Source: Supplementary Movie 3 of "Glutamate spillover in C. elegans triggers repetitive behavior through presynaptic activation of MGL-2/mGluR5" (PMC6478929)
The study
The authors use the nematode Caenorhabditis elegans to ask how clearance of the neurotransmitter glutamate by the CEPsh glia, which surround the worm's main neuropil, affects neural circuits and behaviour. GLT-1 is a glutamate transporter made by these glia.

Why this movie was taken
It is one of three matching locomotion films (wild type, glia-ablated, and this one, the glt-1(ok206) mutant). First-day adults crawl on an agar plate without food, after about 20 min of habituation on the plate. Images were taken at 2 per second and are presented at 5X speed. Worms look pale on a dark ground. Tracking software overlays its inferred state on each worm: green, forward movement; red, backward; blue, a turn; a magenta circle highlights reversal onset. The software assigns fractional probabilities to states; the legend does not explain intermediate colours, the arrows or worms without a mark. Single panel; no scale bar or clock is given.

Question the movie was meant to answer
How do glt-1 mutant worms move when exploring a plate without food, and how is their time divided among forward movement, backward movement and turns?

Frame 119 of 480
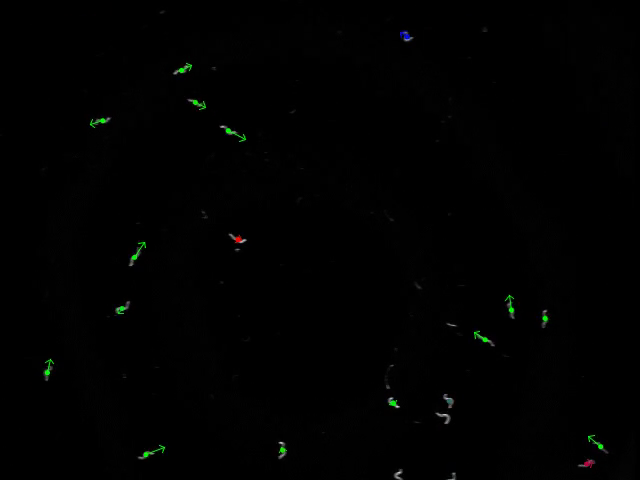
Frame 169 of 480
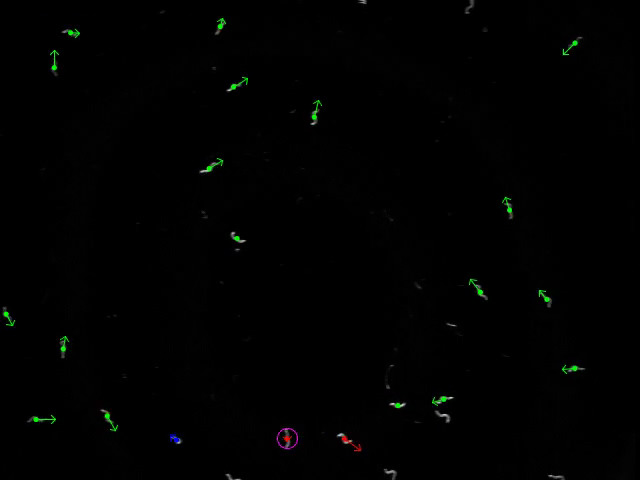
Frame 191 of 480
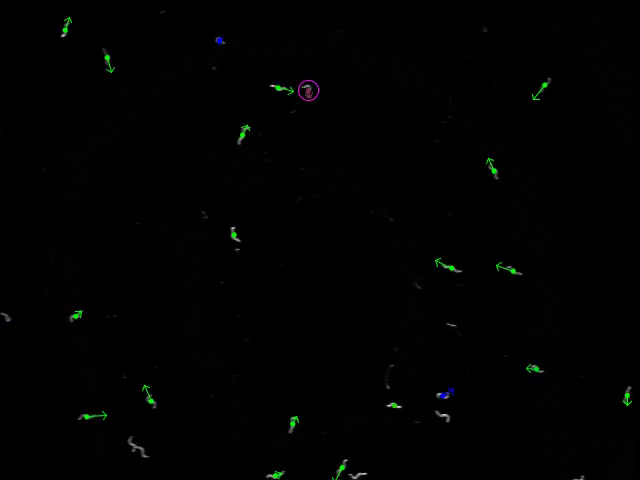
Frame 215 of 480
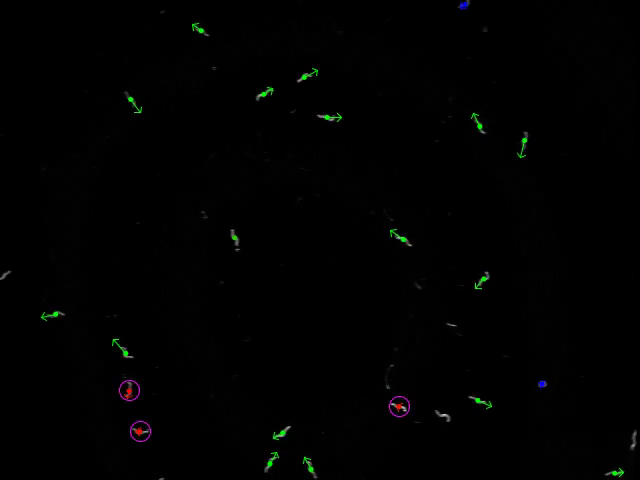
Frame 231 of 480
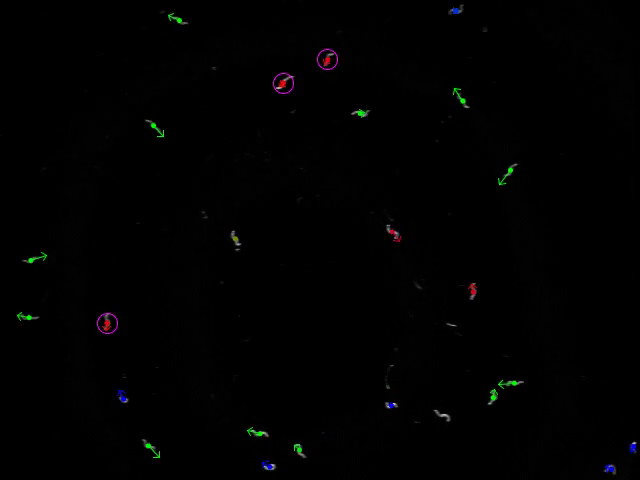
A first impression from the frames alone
Aborted reversals: brief backing returns straight to running without a turn. Seen: some worms get a backward call for only a few frames, travel little and resume forward with no turn call (316, before 394, 405, 429-434). By the notes' tally about one third of mutant reversals skip the turn, while all 16 followed wild-type reversals led to one. Inference: reversal drive in glt-1 worms may often cross the starting threshold without lasting long enough to recruit head-bending neurons, which would loosen the reversal-to-turn coupling. Very short turns succeed after only two or three frames of backing (364, 449, 454), so duration alone may not decide the outcome. Misassigned head direction in slow worms could create some of these calls.

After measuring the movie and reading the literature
Mutant worms' turnless reversals are mostly brief stops
In one film of glt-1 mutant worms, 29 of 87 software-called reversals were not followed by a turn, mostly one-second stops with very little backing, and the authors' own larger data set shows mutants turning after reversals as often as wild type.

A worm that backs up usually ends with a sharp turn, but sometimes it simply runs on. The first reader noticed glt-1 mutants doing the latter and proposed that excess glutamate starts reversals too weak to recruit the turning neurons.

Two limits come first. The wild-type film has only 11 readable circled reversals and no complete one- or two-frame call, so the shortest events cannot be compared between genotypes. Nothing here tests neurons or glutamate.

The events are there. Of 87 readable mutant reversals, 29 had no turn call. Most named examples were found; one at frame 405 reverses again and then turns. Running worms visibly lose speed and resume a similar heading.

Outcome depends on length: turns follow 4 of 22 one- or two-frame calls, 25 of 33 of three or four frames, and 25 of 26 of five to eight; the effect survives resampling by track. So 18 of the 29 turnless calls are about one second long. In 15 measurable moving cases these have almost no net displacement, and 12 back by less than two pixels on a body of about twenty. They are not all pure stops: 9 of 15 exceed one pixel, above the noise of immobile worms, and 3 exceed three. Three- and four-frame turnless calls back up clearly, 5 of 5 measurable. Camera shift and worm contact do not explain the calls.

Does the mutant turn less for a given reversal? For calls of three frames or more, wild type 11 of 11 and mutant 54 of 65, p = 0.35; with uncircled calls added, 16 of 16 and 62 of 77, p = 0.065. These films alone would leave the question open. The glia-ablated film also has turnless reversals, 22 of 64.

The authors' review file is stronger evidence: the fraction of reversals ending in omega turns is about 70% in both genotypes off food, not significant. Turnless reversals are therefore common in their wild type too, and zero in this clip is probably a small-sample feature (chance 0.02 at 70%). The state model permits omega turns only after backward crawling, so some tiny calls before a turn may be imposed (inference).

Short turnless reversals are established wild-type behaviour. What is left is a possible excess of one-second calls, 23 versus four wild-type fragments, p = 0.016, one plate each. The observation is partly right; its proposed meaning is not supported.

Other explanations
1. Weaker reversal-to-turn coupling in glt-1 (first reader). For: 29/87 versus 0/11 without a turn, unmatched p = 0.03; p = 0.065 for all 3+ frame runs. Against: circled calls of 3+ frames p = 0.35 (low power); authors' omega fraction equal. About 7%.

2. Real excess of tiny stops or backings in glt-1 with the turn rule unchanged. For: 23 short circled calls versus 4 WT fragments, exposure-corrected p = 0.016; 9/15 exceed immobile noise. Against: one plate per genotype; longer calls rise more (71 vs 11); authors see no difference in time paused off food. About 10% as a specific reproducible effect.

3. Swapped head and tail in slow worms. For: repeated calls from two near-immobile animals. Against: most short no-turn calls are in worms running about 2 px/frame that keep their heading. Explains a minority.

4. Contact with other worms. Against: close body in 1/21 no-turn and 2/32 turn events. Unlikely.

5. Camera or plate jolt near frame 231 (6 onsets in 4 frames, p = 0.052). Against: debris moves <=0.1 px. A vibration felt by worms but not seen is not excluded. Unlikely.

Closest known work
Nearest: PMC6478929 (source; opened): its peer-review figure measures the fraction of reversals ending in omega turns in the same mutant and finds no difference from WT. Not split by duration.

PMC8570696 (eLife 2021; opened): names 'pure reversals' that end in forward runs, short reversals under half a body length, and states that long reversals are more likely to end in an omega turn, citing earlier work; loss of RIM glutamate release shortens reversals with normal omega coupling. Differs: release, not clearance.

PMC7338056 (Wang 2020; opened): wild-type touch-neuron-evoked reversals end without a turn in 272 and with a turn in 322 trials. Differs: evoked, no glt-1.

Left as new: only the per-duration split in one glt-1 film and the possible excess of 1-s calls, unreplicated.

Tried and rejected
Early marker detectors picked up arrowheads and were replaced; the final one was checked by eye at frame 231. Body-centroid positions were noisier than markers in WT (0.80 vs 0.67 px) and the run failed for memory. A label-free stall search was dropped: it found unlabelled events with large apparent backing in all films, partly linkage noise. A first reading, 'no measurable backing' in short calls, was withdrawn: net displacement is near zero but peak-to-trough backing is about 1 px, above immobile noise. Jolt and contact were tested and rejected. A search for glt-1 reversal duration returned only the source paper as relevant.

